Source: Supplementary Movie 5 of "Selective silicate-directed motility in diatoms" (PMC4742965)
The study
The authors examine whether and how the motility of single-celled benthic diatoms depends on dissolved silicic acid (dSi), which they need to build their cell walls. The main species, Seminavis robusta, is a pennate diatom that glides back and forth on surfaces.

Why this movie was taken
It is a longer recording (1 h) than the standard 10 min assay. S. robusta strain P36 MT+ was starved of silicon (in the general protocol, grown to stationary phase, then kept 3 days in low-silicon medium) and exposed to an aluminium oxide particle (the "bead") loaded with dSi (standard load about 1.4 nmol), which diffuses out into the water. The study also uses beads without dSi as controls. Single panel, greyscale light microscopy on an inverted microscope; no fluorescent marker is described. The small elongated objects are the diatoms; the large object left of centre is the bead. Printed clock in min:s, 00:00 to 60:00; playback accelerated 50 times. Scale bar 100 µm.

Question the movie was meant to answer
How do the starved cells move and distribute themselves over one hour in the presence of a dSi-loaded bead?

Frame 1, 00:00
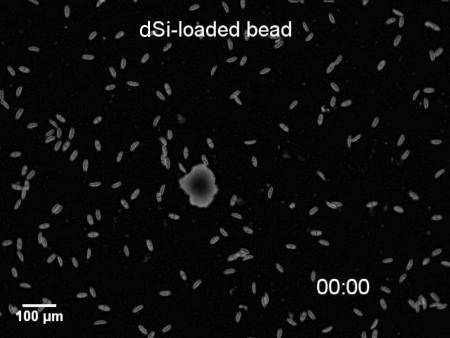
Seminavis robusta is a pennate diatom that builds its silica wall from dissolved silicic acid, taken up through membrane transporters. In other work, silicon-starved diatoms stall in the cell cycle because they cannot complete the new valves each daughter needs, so finding silicon decides whether a cell can divide. The cell has no flagella. In raphid diatoms generally, it glides by secreting adhesive mucilage through the raphe, a slit in the wall, probably driven by actin and myosin beneath it, and it can reverse along its long axis. Here the bead is a local silicon source. Small molecules cross 100 µm in seconds, so a gradient should form early and then weaken as the bead empties. The test is whether starved cells sense it and bias their gliding toward it.

At the start, the cells show no obvious response. Single cells, roughly 35 µm long, lie scattered across the surface with mixed orientations, and the few pairs and small clumps are mostly far from the bead. Only two or so cells touch or nearly touch its edge, no more than chance could give. The cells look intact, many with a paler or darker mid-cell division that probably marks the gap between plastids. A still cannot show whether they are gliding.

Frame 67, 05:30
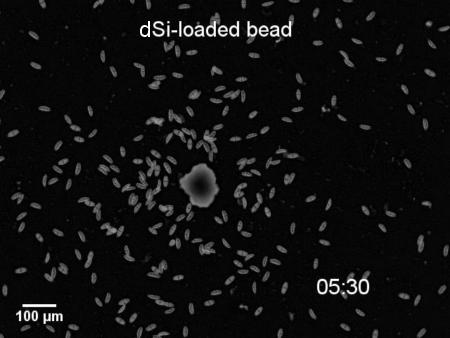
The starved cells are gliding and gathering around the silicon source. Their positions rearrange throughout, while the bead and a debris clump stay put, so drift of the water does not explain it. The build-up is gradual: little bias shows in the first minute, loose groups form near the bead by about two minutes, and by 05:30 a crowded zone surrounds it, with about two and a half times as many cells within 200 µm as at the start, while the far side of the field to its right has thinned. Division is far too slow to supply these cells, so they must have glided in, some probably from outside the view.

This fits cells sensing dSi and biasing their runs or reversals up the gradient. In the study's matching movie of the same strain, a bead without dSi gathers no cells, so the alumina itself is an unlikely lure. Slowing near the source is also an unlikely trap so far: cells near the bead change place at least as fast as those farther out, and starved S. robusta is reported to speed up about twofold around dSi (PMC6331598). Cells near the bead point in many directions, so they are not simply lined up toward it. Most also stop short of its surface, leaving a sparse, uneven margin, perhaps because dSi there already saturates their sensing or conditions at the surface are unfavourable.

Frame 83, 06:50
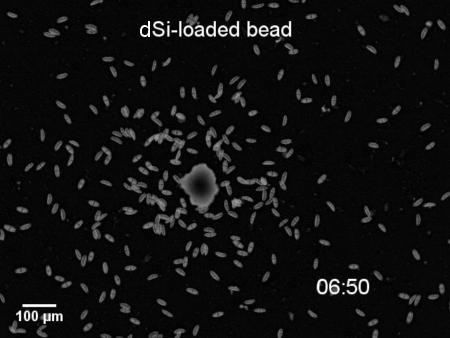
The starved cells keep gliding and draw modestly closer to the silicon source. The crowd has tightened, mostly to within about 150 µm of the bead, while the zone farther below it has thinned. A few more cells now lie against the bead, including along its lower edge, so the sparse margin I noted earlier is no fixed barrier, which weakens the idea that the surface repels them.

Cells near the bead are not stuck there. Clumps form and break up within 10 to 20 seconds, and neighbours keep changing places and orientations at least as fast as cells farther out. The crowd therefore seems to be held by continuing movement, probably through reversals or turns that return cells toward higher dSi, rather than by slower gliding near the bead.

Not every cell takes part: several outlying cells, many on the thinned far side, hold the same place and angle throughout. They may be inactive or firmly attached, and their stillness again argues against water flow.

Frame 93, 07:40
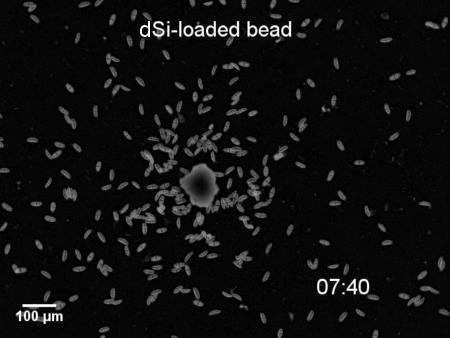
The starved cells go on tightening around the silicon source, but the gain over these 50 seconds is modest. The ground to the upper left, about 150 to 300 µm from the bead, has thinned, while more cells lie close below and beside the bead, some packed in short rows against its lower edge. The crowd stays patchy, with gaps beside dense groups.

Turnover is fast. Nearly every group near the bead has a new arrangement every 10 to 20 seconds, so cells probably glide at several µm per second and are held by repeated returns rather than by settling down.

The clumps most likely form when crowded gliders collide and briefly stick through their mucilage. Mating is unlikely: S. robusta generally needs two mating types, and only MT+ was added here. The motionless outliers, including several on the sparse side, still have not moved, so a minority remains unresponsive or firmly attached.

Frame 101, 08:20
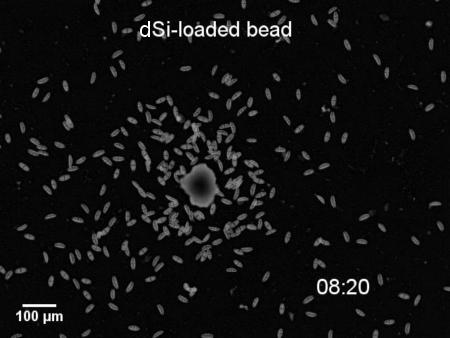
The starved cells now hold their gathering around the silicon source more than they tighten it. The open ground below the crowd, roughly 200 to 350 µm from the bead, has lost cells, so some inward movement probably continues. But the packed rows that pressed against the bead's lower edge have broken up, leaving only scattered cells in contact, and the crowd is spread more evenly around the bead, especially above it. Contact with the surface is therefore brief, and cells seem to be retained in a zone around the source rather than captured by it.

This looks like arrivals nearly balancing departures while the cells keep gliding, with neighbours rearranged within 20 seconds. A weakening gradient could also be slowing the gain, but 40 seconds is too short to tell.

A few cells at the crowd's outer edge keep the same place and angle, just like the motionless outliers, so immobility is not confined to cells far from dSi.

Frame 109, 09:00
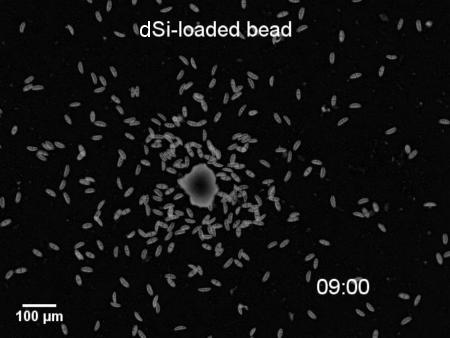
The starved cells keep their gathering around the silicon source through near-complete turnover, and it is still growing slightly, from about 117 to about 124 cells within 200 µm of the bead. Its dense patches have moved. Groups above and to the right of the bead regroup within 20 seconds, and by 09:00 the densest packing is to the upper left and lower right, while the ground directly left is sparse. The patches are therefore probably passing collisions of gliders, not favoured sites.

At the several µm per second I estimated, a cell on a straight run could leave this zone in about 40 seconds. That the crowd does not spread out suggests that cells turn back near the source. Continued gliding here also suggests that reaching dSi does not promptly switch motility off, perhaps because refilling silicon stores takes longer.

Few cells touch the bead, and its left edge is bare. Several motionless cells, including two at the crowd's upper edge, still have not moved.

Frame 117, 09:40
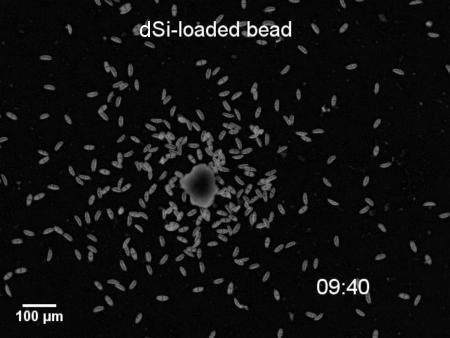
The starved cells keep adding slowly to their gathering while they exchange places, with about 130 cells now within 200 µm of the silicon source, and the exchange reaches the bead itself. Its left edge, bare at 09:00, holds a short curved row of cells by 09:40, with tight groups at its upper right and lower right edges. That bare edge was therefore a passing gap, and no side of the bead looks closed to the cells. Arrivals still slightly outnumber departures, as expected if dSi is still leaking out.

The dense patch to the upper left has loosened, while a side-by-side row above the bead and a compact clump to its right appear and break up within about 20 seconds each. This supports brief sticking between colliding gliders rather than lasting aggregation.

Roughly two dozen outlying cells keep exactly the same place and angle while neighbours glide in and out around them, whereas hardly any cell in the crowd does. Because the still outliers share nearly the same water as the gliders beside them, their stillness probably reflects cell state or firm attachment, not local dSi.

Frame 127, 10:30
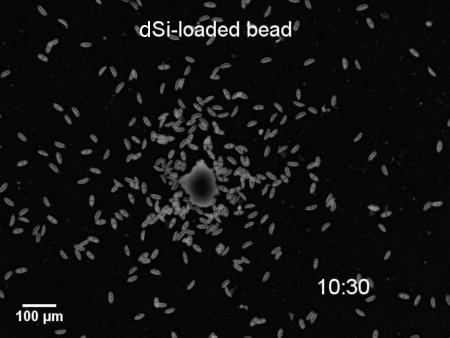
The starved cells have drawn in closer to the silicon source. At 09:40 many cells lay 150 to 250 µm out, to the lower left and lower right; by 10:30 that ground has thinned and cells are packed within roughly 100 µm of the bead's edge, most densely below it and to its lower left. The number within 200 µm has barely changed, so this is mainly an inward shift of cells already gathered. It builds through the second half of the interval, but the rows at 07:40 dispersed within 40 seconds, so this packing may not last either.

Gliding remains fast, with groups above and beside the bead rearranged every 10 seconds or so, at least as quickly as cells far away. Slower gliding is therefore unlikely to hold the crowd at this stage. The gathering has now persisted beyond ten minutes, so the cells are probably not yet sated, and enough dSi may still be leaking out to guide them. In the tightest clumps some cells appear to overlap, probably climbing over one another. The motionless outliers still have not moved.

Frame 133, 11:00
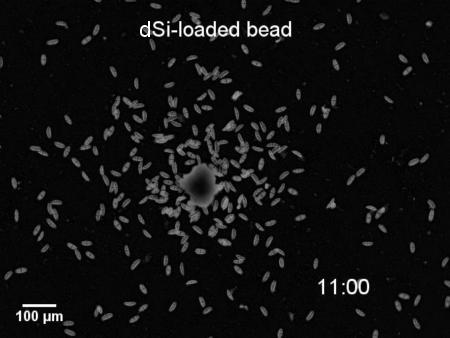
The starved cells have loosened their tight packing around the silicon source without abandoning it. The dense groups below and to the lower left of the bead break up progressively over these 30 seconds. By 11:00 cells are more evenly spaced within about 200 µm, with more lying 200 to 300 µm away to the upper left. The inward shift at 10:30 was therefore probably a passing fluctuation, like the rows at 07:40, rather than a new, tighter stage.

Such quick dispersal, with cells near the bead still changing place as fast as those farther out, argues against cells stalling there. Cells probably overshoot, then reverse or turn back, so the crowd keeps changing its spread. A failing dSi gradient would also loosen it, but 30 seconds cannot show that.

A few cells still touch the bead, mainly at its lower left, and its outline changes as contacts come and go. The motionless outliers, including the pair at the far lower left, still have not moved.

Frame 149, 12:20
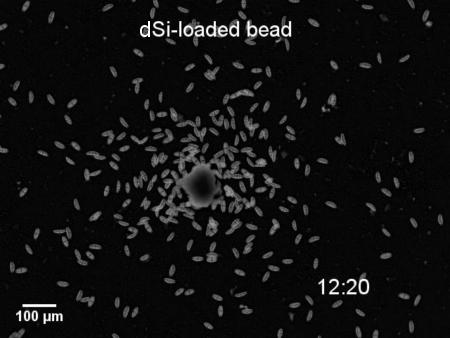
The starved cells have pulled back into their gathering, undoing the loosening seen at 11:00. By 11:40 the ground 200 to 300 µm from the bead to the upper left has largely cleared. At 12:20 most of the crowd again lies within about 200 µm, with fresh groups against the bead's upper left, lower left and right edges. Because the crowd recovered within about a minute, to slightly more cells than before, the loosening was probably a fluctuation, not the dSi gradient failing.

Groups still re-form every 20 seconds with no preferred orientation toward the bead, so a cell probably compares dSi over time as it glides, reversing less often while the level rises, rather than steering its body up the gradient.

Many outliers still hold their exact place and angle. At the far lower left one of the motionless pair has now shifted or been replaced while the other stays put, so some apparent immobility is only a long pause.

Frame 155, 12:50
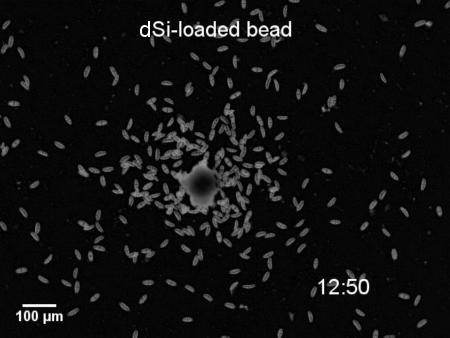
The starved cells keep their gathering around the silicon source by exchange, with no clear net gain over these 30 seconds. Most still lie within about 200 µm of the bead. The dense patch to its lower left at 12:20 has broken up, while new groups form to the upper left and lower right, and neighbours change every 10 seconds.

Cells keep probing the bead itself. Blurred projections, probably cells pressed against or climbing its sides, change place along its edge, and by 12:50 they jut from its top, upper left and lower margin. None of these contacts visibly becomes a lasting layer, so cells reaching the source apparently stay motile.

At the far lower left, one cell of the pair I discussed holds its exact place and angle; its partner leaves, and another cell briefly lies beside it around 12:40 and is gone by 12:50. So that pair is probably one inactive or attached cell with passing visitors, and immobility there belongs to the individual cell.

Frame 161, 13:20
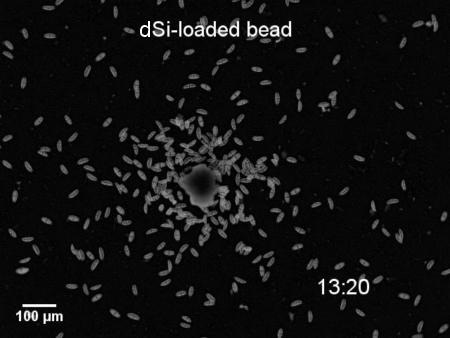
The starved cells keep their gathering around the silicon source by exchange, with at most a slight gain: the ground roughly 200 to 250 µm above the bead has thinned, a change no larger than earlier fluctuations. The dense patch to the lower right has loosened, while packing builds above and to the upper right over the last 20 seconds.

The projections on the bead come and go, which supports reading them as cells rather than part of the bead. The one at the top is gone within 10 seconds and the upper-left one within 20, while a tight group has formed against the lower-right edge by 13:20. A few short, rounded profiles nearby are probably cells tipped on end, perhaps while climbing over others.

At the upper left, one outlying cell keeps its exact place and angle after its partner leaves within 10 seconds. This again suggests that immobility belongs to individual cells rather than to their location.

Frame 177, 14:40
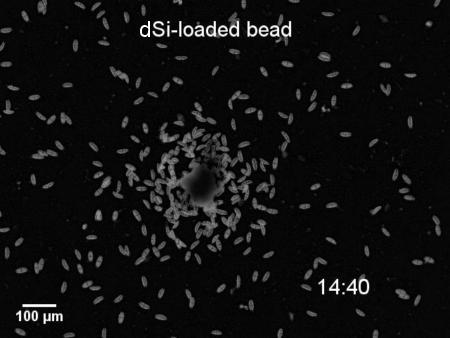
The starved cells hold their gathering at its fullest so far: about 140 cells, more than four times the starting number, lie within 200 µm of the silicon source around 14:00, and nearly as many at 14:40. The crowd is slightly tighter, because its outer fringe has thinned, most above and to the right of the bead. Cells are still exchanging places, and patches that form below the bead at 13:40 and to its lower right at 14:00 are rearranged 20 seconds later, so continuing returns still explain the crowd better than settling.

Activity at the bead surface is stronger than before. Dim, blurred profiles appear along its right side at 14:00, then more extensively at its upper right and lower left by 14:40, making its outline ragged. These are probably cells crowding or climbing its flanks, out of focus or shaded, though released material or mucilage could contribute. Their changing positions argue against a fixed layer so far.

Several outliers on the sparse right side still hold their place and angle, consistent with inactive or attached individuals.

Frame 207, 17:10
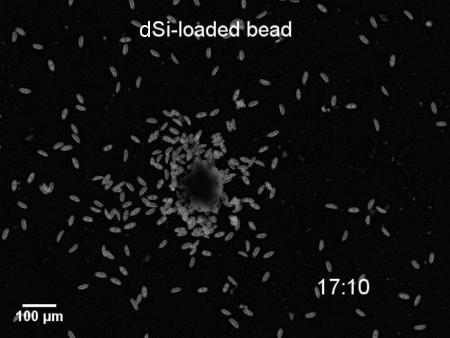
The starved cells contract around the silicon source as the outer part of their gathering thins. Cells stay as dense as before within about 100 µm of the bead, packed below it and to its upper left, but numbers 100 to 200 µm out fall by about a fifth, the open ground to its right beyond 250 µm has largely emptied, and only a loose group still trails to the lower left. The count within 200 µm has dropped about a tenth from its peak, so the crowd has stopped growing.

Cells increasingly occupy the bead itself. Short blurred projections fringe mainly the right side at 16:00, then much of the margin by 16:40 and 17:10, and are probably cells pressed against or climbing its flanks above the focal plane. Some cover has therefore persisted for over a minute, so my earlier impression that contacts form no lasting layer needs softening, though the fringe keeps changing shape. Climbing hides cells, so part of the drop may be cells on the bead rather than cells that left.

More cells near the source now hold their place and angle: about one in seven of those 50 to 200 µm away stays put for two minutes, against about one in twenty at 09:00. Some arrivals are probably beginning to settle, while the fraction of still cells farther out is unchanged.

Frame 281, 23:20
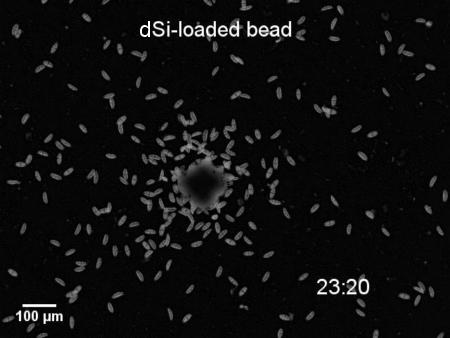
The starved cells thin further around the silicon source while the bead itself stays occupied. The crowd holds steady at 18:10 and 19:20, but from 20:20 it declines again, and by 23:20 cells near the bead are separated by wide gaps. Over the last three minutes more cells appear 200 to 350 µm away to the left and lower left, and a few have re-entered the empty ground to the right. Because this follows the loss of the outer fringe by 17:10, it looks like a second step of a real decline rather than another dip. It may reflect a weakening dSi gradient or partly sated cells turning back less often.

Settling near the source has grown meanwhile. About a quarter of the cells 50 to 200 µm from the bead now hold place and angle for two minutes, several times the share at 09:00, while farther cells show no such rise. In other work on S. robusta, cells slow down and recover after locating a nutrient hotspot (PMC6460271), which these cells may be doing.

Blurred projections fringe nearly the whole bead and persist throughout, so the contacts I called brief at 08:20 have given way to lasting cover, probably cells on its flanks. In the study's dSi-free movie the bead keeps its outline for the hour. One bent chain left of the bead stays in place from about 20:20, so not every clump is fleeting.

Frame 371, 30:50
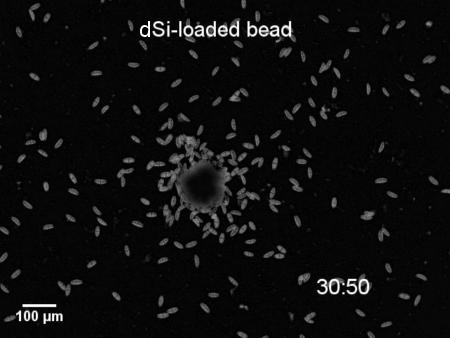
The starved cells hold a smaller gathering close to the silicon source, and a growing part of it has settled. The loose groups to the left and lower left have thinned by about 27:00, and at 30:50 most of the crowd sits within roughly 100 to 150 µm of the bead, with scattered cells beyond, more of them to the upper right. The number within 200 µm falls only slightly, so the loosening at 23:20 was not the start of a quick general dispersal.

About a third of the cells 50 to 200 µm from the bead now keep the same place and angle for two minutes or more, in the zone where almost all were gliding at 09:00. Cells farther out show no such rise. Arrivals therefore probably stop near dSi after several minutes, perhaps to take it up and resume their cell cycle, and this settling helps hold the crowd together. Among the gliders, numbers near the bead keep falling, which fits either dSi that rises steeply enough to turn cells back only close to the bead, or cells that have refilled their silicon stores leaving.

The cover on the bead persists but keeps shifting, with overlapping profiles changing sides and the margin smoother by 30:50, so its cells probably still turn over. The bent chain I noted at 23:20 has dispersed, so its stay was temporary.

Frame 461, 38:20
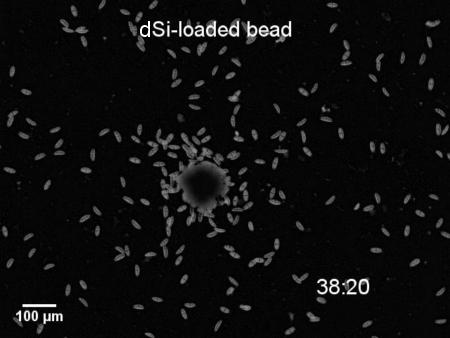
The starved cells keep a reduced gathering around the silicon source, partly gliding and partly settled. It stays nearly constant in size from 33:20 to 37:00 while cells shift about: they pack below the bead at 33:20, spread out by 34:40 to 35:50 and draw in again at 37:00. By 38:20 they thin to the right and below, leaving the densest group above and to the upper left. The last drop may be another fluctuation, but the crowd is clearly smaller than in the first 20 minutes. That fits a weakening dSi gradient that turns fewer cells back, or refilled cells losing interest.

About a third of the cells within 200 µm, to the left, right and upper left of the bead among other places, hold place and angle for two minutes, and about sixteen have done so since 30:50. The settled group has stopped growing, so what shrinks is the gliding part of the crowd, and density alone overstates continuing attraction. Most other cells still rearrange, so gliding has not shut down.

The bead's cover persists, though its lobes change place and its outline is rounder at the end, so cells on its flanks probably still exchange.

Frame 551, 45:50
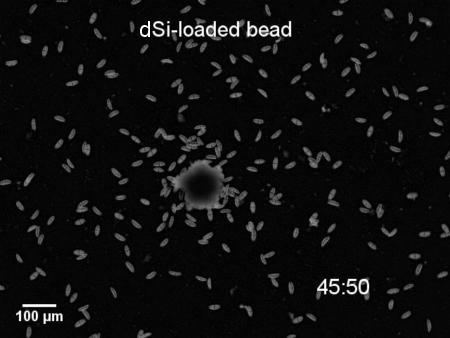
The starved cells that still glide are dispersing, and the gathering shrinks to a loose remnant around the silicon source. The ground below and to the lower left of the bead thins gradually, while cells repopulate the sparse right side and spread more evenly across the field. Dense groups persist longest just above the bead, at 42:00 and 43:20, and are looser by 45:50. Because this extends the decline I described at 38:20, a spent dSi gradient that turns back few cells is now more plausible, though refilled cells losing interest would look the same.

About twenty cells within 200 µm hold the same place and angle as at 38:20, so settled cells make up roughly two fifths of those on open ground nearby. The gliders among them are by now about as sparse as at 00:00, before the cells had responded. Little attraction of moving cells is therefore visible any more.

Gliding itself has not failed: most cells elsewhere change place, and the short-lived pairs far from the bead are probably collisions, since division should take much longer. The bead's ragged cover persists with shifting lobes, so some cells apparently still visit its flanks.

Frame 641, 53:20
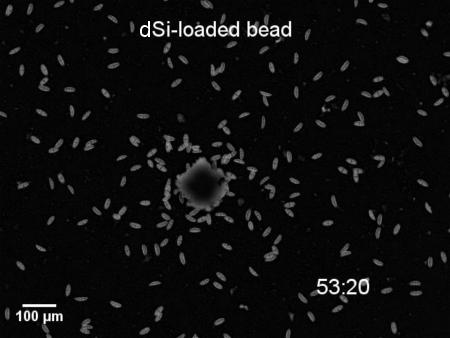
The starved cells leave a small remnant gathering around the silicon source, now shrinking only slowly, while the rest of the field stays loosely and fairly evenly occupied. Groups keep re-forming within about 100 µm of the bead: above it and to its upper left throughout, to its lower left at 50:50, and along its left edge from 52:00 to 53:20. Passing gliders probably collide there with cells that stay put, so the groups alone do not show that dSi still turns cells back.

More than a third of the cells 50 to 200 µm from the bead are motionless for two minutes, and the gliders among them are scarcely denser than at 00:00. The remnant therefore mostly reflects cells that settled near the source, although a little dSi may still leak out. About thirty cells in the field keep the same place and angle as at 45:50, over half of them within 200 µm of the bead.

The cells on the bead still exchange. The broad lobe on its left side has gone by 53:20, leaving shorter projections around the margin. Most cells elsewhere change position, so motility persists at nearly an hour.

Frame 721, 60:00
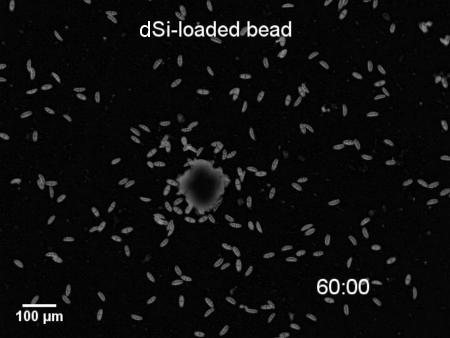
The starved cells end the hour much as they were at 53:20, with a small gathering around the silicon source and the rest of the field loosely occupied. Groups form at the bead's left edge by 55:40 and below it at 56:40, while the ground farther below empties and then refills by 59:00 to 60:00, so most cells away from the bead are still gliding. Projections around the bead also keep shifting, which suggests that cells still visit its flanks.

About twenty cells within 200 µm, including some above, left and just below the bead, keep the same place and angle as at 53:20. They are nearly half of the cells 50 to 200 µm from the bead, and the gliders among the rest are no denser than at 00:00, so the remnant consists of settled cells and the bead's cover rather than continuing attraction.

Over the hour, the cells gathered within minutes, reached a peak of more than four times the starting number around 14 minutes, then declined unevenly to about twice that number. Some cells probably found dSi, stopped beside it and stayed, while the others drifted off as the gradient weakened or their stores refilled. The study's matching dSi-free bead gathers no cells over the hour, so dSi is the likely lure, but only tracks and dSi measurements could separate a spent source from sated cells.

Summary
Starved *Seminavis robusta* cells glide over the surface, probably by secreting mucilage through the raphe. At 00:00 they lie scattered, with few touching the bead. By 05:30 about two and a half times as many lie within about 200 µm of it, some probably coming from outside the view. The crowd keeps growing, by turnover, to a peak of more than four times the starting number at about 14:00, while its members change places as fast as cells farther out (09:00, 12:50). At this stage cells are therefore probably held by reversals or turns that bring them back, not by slowing. From about 14:40 the outer fringe thins (17:10), and a second decline follows from 20:20 (23:20). Meanwhile blurred projections, probably cells on its flanks, come to cover the bead and remain to the end. From about 13 to 20 minutes more cells beside the bead stop moving: the share holding still 50 to 200 µm away rises from about 5% at 09:00 to about a third by 30:50 and nearly half at 60:00, with no such rise farther out. The gliding part of the crowd keeps dispersing (38:20, 45:50), so the final remnant, about twice the starting number, consists largely of settled cells.

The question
The movie answers the question clearly for distribution and partly for movement. Cells start scattered (00:00), form a dense crowd within minutes (05:30, 09:00, 12:50), then thin unevenly (17:10, 23:20, 45:50) to a small remnant (60:00). Gathering does not require them to stop, but staying does seem to end in settling. The cells show no common orientation toward the bead, which suggests biased reversals or turns rather than steering. The study's matching movie of the same strain with a dSi-free bead shows no gathering for an hour, so dSi is the likely cause. Other work reports that starved cells speed up around dSi (PMC6331598) and slow down to recover after finding nutrient hotspots (PMC6460271), which fits this sequence. The frames cannot show whether the later decline comes from a spent gradient or from refilled cells losing interest.

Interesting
First, cells settle beside the source only after about ten minutes of fast gliding there (09:00, 17:10, 30:50). They may be taking up dSi and resuming the cell cycle, or be held by mucilage. I am confident that motionless cells accumulate near the bead, but not why. Tracking single cells with a silica-deposition dye and a DNA stain would test this.

Second, the bead's cover builds as the crowd declines and persists (17:10, 23:20, 60:00), whereas the dSi-free bead keeps its outline. Cells may climb to the strongest dSi source. I am fairly sure the projections are cells, but unsure why they stay. Confocal imaging of chlorophyll on loaded beads would count them and measure how long they stay.

Third, the crowd loses its outer part first, between 14:40 and 17:10, while the inner 100 µm stays packed. The effective dSi gradient may be contracting, or cells may be moving onto the bead and out of view. I am moderately sure of the pattern. Measuring dSi over time and replacing the bead late would separate a spent source from sated cells.

